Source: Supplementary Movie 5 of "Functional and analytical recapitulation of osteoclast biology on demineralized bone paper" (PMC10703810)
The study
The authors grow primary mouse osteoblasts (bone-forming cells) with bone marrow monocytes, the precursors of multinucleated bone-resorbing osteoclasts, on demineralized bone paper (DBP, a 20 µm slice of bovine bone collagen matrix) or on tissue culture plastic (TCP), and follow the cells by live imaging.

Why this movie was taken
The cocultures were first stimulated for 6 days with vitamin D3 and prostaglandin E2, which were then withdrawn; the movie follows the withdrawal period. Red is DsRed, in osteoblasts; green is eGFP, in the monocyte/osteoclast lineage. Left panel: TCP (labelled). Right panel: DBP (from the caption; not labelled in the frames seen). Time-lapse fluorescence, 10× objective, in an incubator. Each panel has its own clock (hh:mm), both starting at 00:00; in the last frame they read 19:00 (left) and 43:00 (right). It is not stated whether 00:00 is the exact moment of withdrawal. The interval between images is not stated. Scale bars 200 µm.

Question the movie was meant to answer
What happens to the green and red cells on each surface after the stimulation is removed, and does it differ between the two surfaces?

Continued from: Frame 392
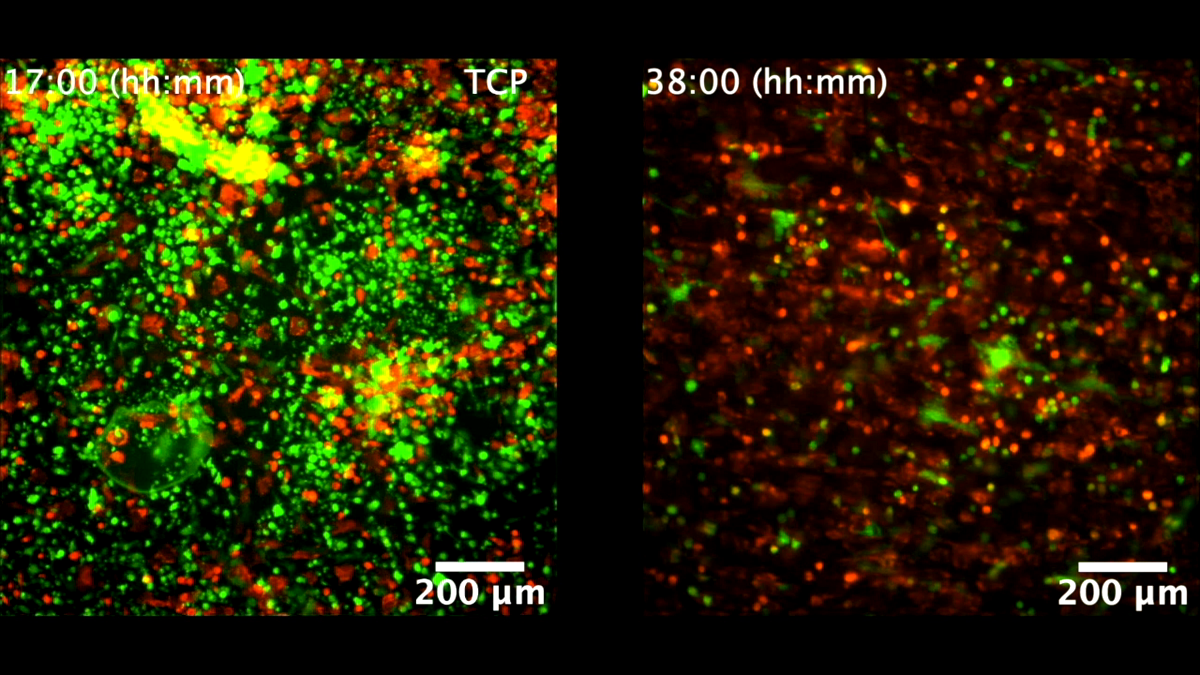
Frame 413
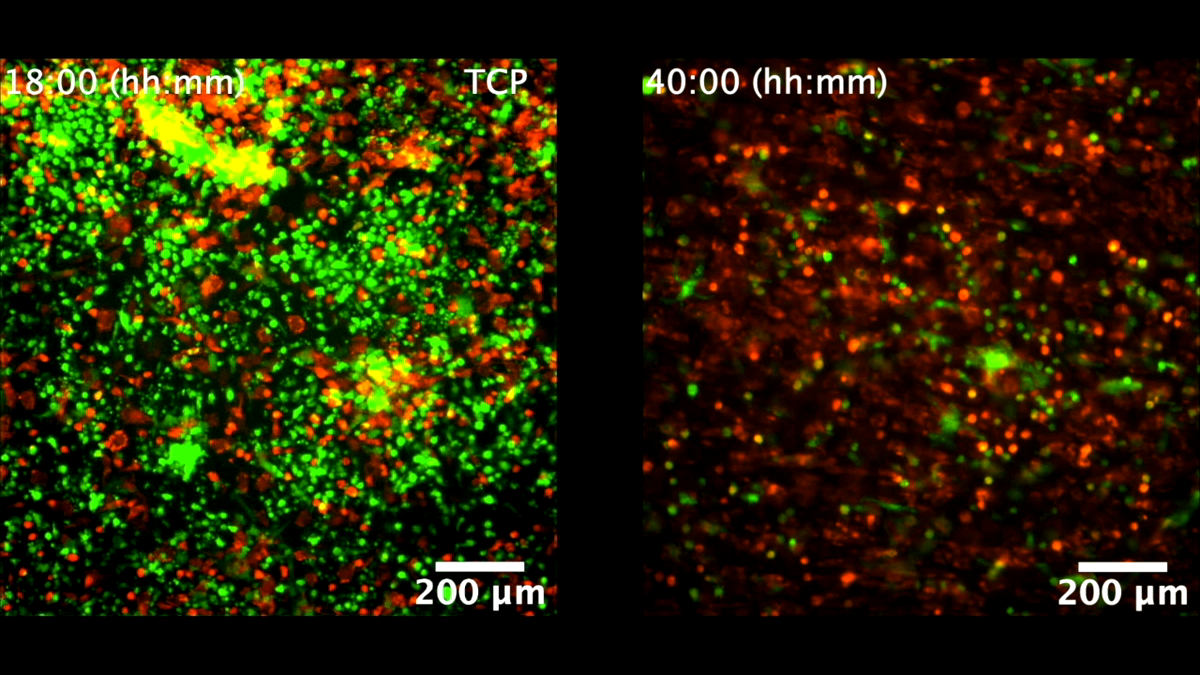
The last large spread osteoclast on plastic now collapses, completing the loss of thin discs in this field. Within one hour the lower-left cell goes from a rimmed disc roughly 250 µm across to one dense, ruffled eGFP mass under 100 µm, with no trailing edge left. This is the same form its neighbours took before they disappeared, so failing edge adhesions and actomyosin contraction probably precede death here too, although this cell has respread before. Small eGFP bodies remain abundant, so what is being lost is the giant cells rather than all eGFP cells.

On DBP, the upper-left star-shaped cell is still a thick triangle at 39:00, then shrinks by 40:00 to a small, dim, elongated body: it has retracted, without visible fragmentation. The central cell stays attached but becomes smaller, while its lower neighbour rounds up and dims. Others remain active: the cell at the left edge lengthens and branches, and one near the right edge appears as a brighter, elongated body. Decline there is still gradual and cell by cell.

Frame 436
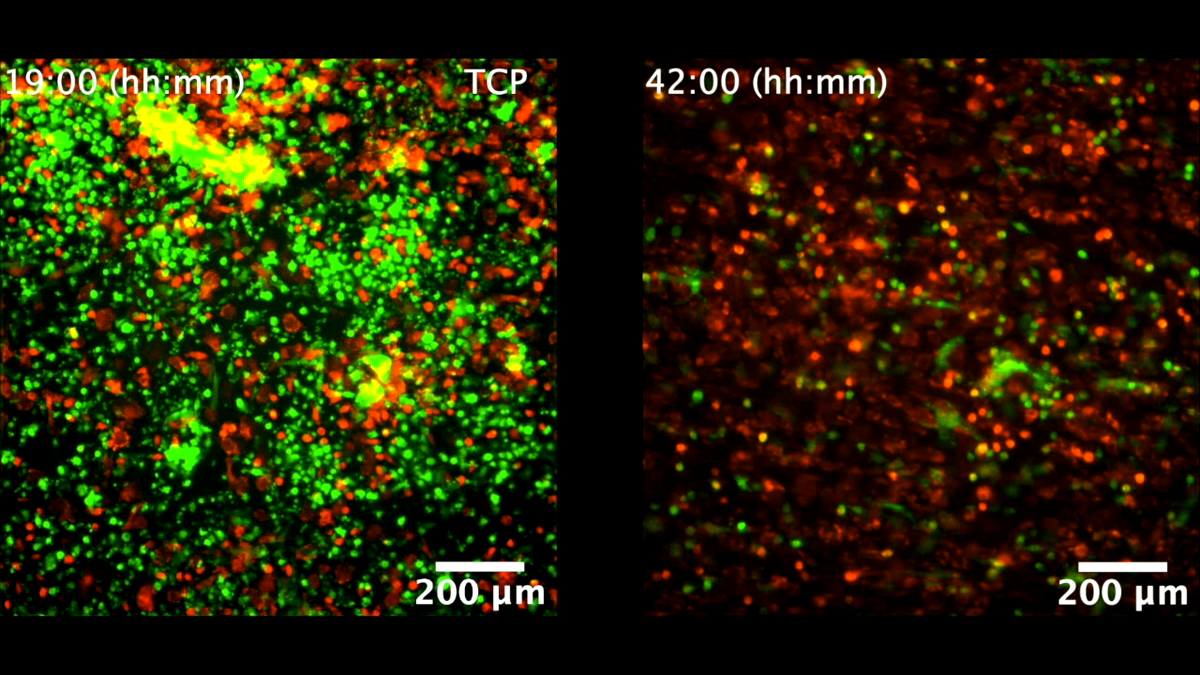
The DBP culture still holds active osteoclast-like cells at 42 hours, while plastic, at 19 hours, shows no giant disc re-forming. On DBP, the central cell narrows and lengthens by 41:00, then bends into an arc with small eGFP bodies along its side by 42:00. Actin-driven reshaping could produce the arc, but the small bodies also fit early fragmentation. Its lower neighbour, which had rounded and dimmed, broadens again, so I read that change too readily as decline. A curved eGFP cell appears nearby, by spreading or migration. The left-edge cell shortens and dims into an irregular patch. A separate, dim two-signal cell above the shrunken upper-left cell condenses to a bright body by 41:00 and is a cluster of round bodies at 42:00, as in apoptosis, while the shrunken cell itself persists as a small, dim patch.

On plastic, the last collapsed cell becomes looser and more uneven, as expected of breakup, although it has not vanished. Small eGFP bodies in the area the joined disc vacated hold their number and sit in tight patches, so the refilling has levelled off; whether they are motile precursors or fragments cannot be told. The lower two-signal mass stays small beside DsRed cells.

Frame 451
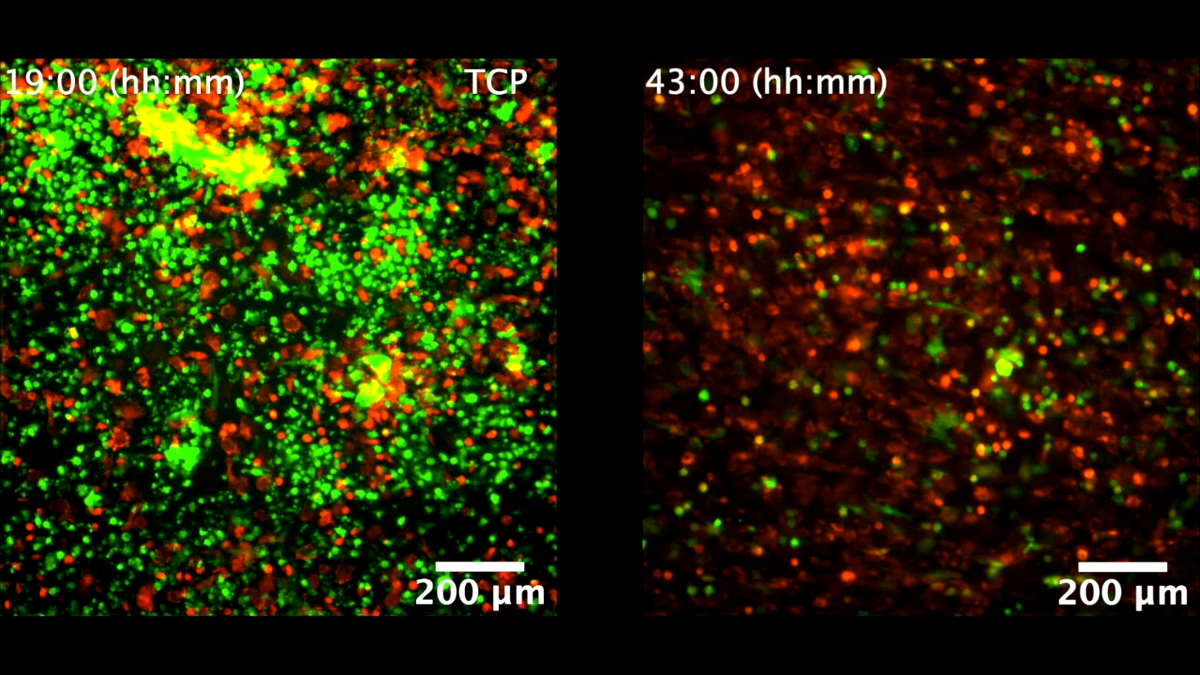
The central osteoclast-like cell on DBP now collapses within one hour, probably dying. Its arc, roughly 140 µm across, is replaced by a bright, smooth, round eGFP body about 40 µm wide with irregular lobes on top, while the small eGFP bodies that lined one side remain as a separate cluster. Contraction with blebbing and apoptotic fragmentation fits best: in a companion movie, osteoclasts on DBP treated with a bisphosphonate round into similar bright bodies that turn positive for caspase-3/7. No death reporter is present here, and this cell has compacted and respread before. The elongated cell near the right edge is gone, by death or movement, and so is the two-signal cluster. Others remain active: the curved cell becomes small and angular, its lower neighbour stays spread, and the left-edge cell regains short processes.

The TCP clock and image have not advanced. In these single fields, the giant osteoclasts on plastic were lost largely in a wave by about 18 hours, whereas large eGFP cells on DBP held at about 30 until 20 hours and then declined piecemeal to about five. Matrix-supported survival is possible, but differing cell size, density and uncertain withdrawal times leave the cause open.

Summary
Stimulated osteoblasts supply RANKL, which other work shows supports osteoclast fusion and survival; the movie follows the cells after stimulation ends. On plastic, sparse, often rounded DsRed osteoblasts share the surface with giant, thin eGFP osteoclast-like cells. These spread, contracted and sometimes respread; two were lost early, by 02:00 and 08:00. Two touching discs came to share one rim by 05:00, which reached nearly 600 µm by 10:00, with only an osteoblast process along the old boundary; fusion is likely but unproven. From 14:00 the remaining discs collapsed into dense masses, most of which disappeared by 17:00; the last spread disc collapsed by 18:00. Failed edge adhesion followed by death and breakup is likely. Many small eGFP cells or bodies remained.

On bone paper, DsRed osteoblasts kept an aligned layer to 43:00, though alignment weakened and small round DsRed bodies increased by about a fifth after the first hours. Thick eGFP cells stretched, branched, migrated and rounded reversibly, and one apparently divided by 13:00. Large eGFP cells numbered about 30 until 20:00, about 15 at 32:00 and five at 43:00. Several went one by one through rounding, blebbing or fragmentation and disappearance, while others thinned; small eGFP bodies did not decline in step.

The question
Partly. Large eGFP cells declined on both surfaces: on plastic, discs spread at 10:00 collapsed between 14:00 and 18:00; on bone paper, loss began after about 20:00 and was nearly complete at 43:00. The eGFP signal also dimmed there, but small bodies dimmed much less than the large cells' total area fell, so bleaching does not explain the loss. Small eGFP cells or bodies survived on both, abundantly on plastic. DsRed osteoblasts stayed scattered and often rounded on plastic and aligned on bone paper, so no osteoblast recovery is shown. The surfaces differ in pattern and pace, but single fields, unequal durations, different starting cells and uncertain withdrawal time leave cause open. A companion movie under continued stimulation shows eGFP cells enlarging on both surfaces up to 63 hours, giant only on plastic, but it covers an earlier culture stage and is not a matched control. Death, fission and detachment were not separated by any reporter here.

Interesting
1. Neighbouring giant cells on plastic collapsed within the same hour (14:00), and another by 15:00. This could mean a shared death signal, mechanical coupling or local detachment. The timing is clear, the cause unknown. Caspase and calcium reporters, with RANKL add-back, would test it.

2. One eGFP cell on bone paper stretched, thinned to a thread and left two bodies holding nearly all its eGFP (10:00 to 13:00). Both stayed active for about 17 hours, touched again at 24:00 to 27:00 without fusing, and parted; one then condensed and was gone by 33:00. This could be osteomorph-like fission that delays rather than prevents death, with moderate confidence, because two touching cells could look similar; a companion movie with stained nuclei shows a multinucleated cell splitting the same way. Nuclear and membrane labels, then RANKL restimulation, would show whether the pieces can refuse.

3. Small eGFP bodies on plastic refilled the area of the largest disc: those above 12 µm rose there from about 77 at 13:00 to about 120 from 17:00, while their density elsewhere hardly changed. They could be precursors moving in, or osteoclast fragments; confidence is moderate for the refilling, low for its source. The bodies' general enlargement since 00:00 came mostly before the collapse and was shared by DsRed bodies, so it may reflect focus or loss of fine debris. Photoconverting the giant cells beforehand, with nuclear and division markers, would identify their origin.

